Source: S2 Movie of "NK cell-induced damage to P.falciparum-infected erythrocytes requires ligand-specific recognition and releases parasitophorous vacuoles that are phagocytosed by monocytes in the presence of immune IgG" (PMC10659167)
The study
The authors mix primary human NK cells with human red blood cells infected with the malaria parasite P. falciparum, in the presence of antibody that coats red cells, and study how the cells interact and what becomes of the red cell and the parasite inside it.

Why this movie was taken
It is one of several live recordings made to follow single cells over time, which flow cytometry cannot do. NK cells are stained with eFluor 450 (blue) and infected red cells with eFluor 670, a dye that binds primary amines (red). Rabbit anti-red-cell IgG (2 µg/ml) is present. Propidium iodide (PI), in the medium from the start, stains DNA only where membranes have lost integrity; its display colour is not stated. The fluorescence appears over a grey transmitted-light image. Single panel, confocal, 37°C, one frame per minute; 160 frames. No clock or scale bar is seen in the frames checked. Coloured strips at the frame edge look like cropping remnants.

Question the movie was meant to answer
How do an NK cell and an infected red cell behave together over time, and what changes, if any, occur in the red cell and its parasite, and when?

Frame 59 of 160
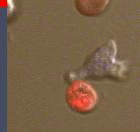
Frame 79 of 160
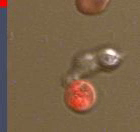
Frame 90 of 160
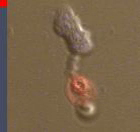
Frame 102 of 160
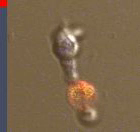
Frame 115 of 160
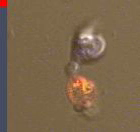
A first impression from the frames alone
Host lysis and parasite permeabilisation are two events about 16 min apart. Most eFluor 670 leaves the red cell between frames 81 and 82, but the parasite stays compact and dye-retaining without distinct PI through frame 96. PI-like signal first appears at 98. PI was present throughout and the host membrane was already open, so the delay reflects barriers around the parasite itself. Inference: effector proteins entering through the opened host, or exposure to medium, breach the parasite later. Because another recording of the study shows a compact parasite surviving over an hour after lysis, simple exposure is the less likely cause here, though this is one cell.

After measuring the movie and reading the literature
Red cell bursts first; its parasite fails later
In the one infected red cell followed here, the cell burst under a killer cell's attack and the malaria parasite inside stayed compact for about 15 minutes before dye could reach its DNA, a two-step sequence the authors already report; what causes the second step is untested.

What causes the parasite to fail is untested: no effector was blocked, and no host-only lysis control for this delay exists among the movies. What is seen, in one of one target cell here, is that the red cell opens first and the parasite later. The authors report exactly this for the same cell.

Host lysis takes one frame: red signal falls from 97 to 55 between frames 81 and 82. The parasite then stays compact in the ghost to frame 96. The PI index is flat over frames 84-96, rises weakly at 97 and clearly at 98. The interval is 15-16 min; the paper's 18 uses a brighter, later frame. Two more cells in S3 have visible lysis: one becomes PI-positive about ten frames later, three after NK contact, and one stays negative from frame 3 to 71. So 3 of 3 ghosts have a PI-negative phase and 2 of 3 convert.

Because PI was present throughout, the delay means that barriers around the parasite outlast the host membrane. That part of the first reader's inference holds. Its second part, that exposure alone is less likely than NK attack, rests on very few cells and meets contrary evidence. In Fig 2F, read by eye, about a third of phalloidin-positive cells are also PI-positive without NK cells, against 31% with NK cells and IgG. One S3 target became PI-positive gradually after only a passing NK approach. I put NK dependence in this cell at about 55% and granule proteins at about 40%. Whether proteins enter before or after host lysis cannot be told. Granulysin can rupture all membranes of late-stage infected cells in cell-free assays (PMC8170093), which makes that route possible without testing it here.

One detail was not found in the paper. At frame 97 the parasite's outline collapses, with contrast nearly halved, while the blob beside it is unchanged. It coincides with a weak, diffuse PI rise and with a swing of the NK body, although earlier swings did nothing. A second measure, red compactness, did not detect it. It is a single-cell lead for the raw channels.

The delay, the sequence and the free-ghost comparison are in the text, Fig 3B, Fig 2 and S3 Fig. S2 Fig was not opened. Novelty of the stated finding is nil and interest is low.

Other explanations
1) Exposure of the parasite to medium, with osmotic or ionic failure and no further NK action. For: about a third of phalloidin+ cells are PI+ even without NK cells (Fig 2F by eye); gradual S3 case; burst-like collapse. Against: 1 of 1 free S3 ghost with visible lysis kept a PI-negative PV to frame 71. About 30%. 
2) Effectors delivered before host lysis and acting slowly. Delivery is invisible; fits as well as entry through the opened host. 
3) Mechanical pull by the NK cell. For: the parasite lies under the attachment, and the NK body swings about 24 px between frames 96 and 97, coinciding with collapse. Against: swings of 28-31 px at 91-92 and 92-93 had no effect. About 10%. 
4) Display threshold hiding earlier PI. Flat index in 84-96, then a steep rise; weak earlier signal not excluded. About 5%. 
5) Egress: no merozoites disperse. About 3%. 
6) Focus change at 97: adjacent blob contrast unchanged. About 3%.

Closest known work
PMC10659167 (source; opened): same cell, same two steps, delay and suggestion that NK cells accelerate the second; quotes 18 min where pixels give 15-16. Nothing of the stated finding is left as new. 
PMC8170093 (passages opened): granulysin lyses late-stage iRBC; parasite LDH release shows all membranes rupture. Cell-free proteins; no per-cell delay in the passages seen. It also notes some low-intensity PI-positive cells after 60 min in its stainings. 
PMC6019063 (passages opened): live imaging of NK ADCC and hemoglobin release; no parasite PI timing in the passages seen. 
PMC5824807 (abstract only): sequential membrane rupture in P. berghei gametocyte egress; natural egress, not immune attack. 
Left as new, one cell only: the DIC collapse at frame 97.

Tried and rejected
Red compactness as a measure of collapse: no change detected, ghost dye dominates. Focus loss and splicing rejected. Earlier PI not detected. My first version said the NK swing came after the collapse; a check shows a swing between 96 and 97 too, so the mechanical rival was raised. The NK-dependence estimate was lowered after reading the no-NK bars of Fig 2F.

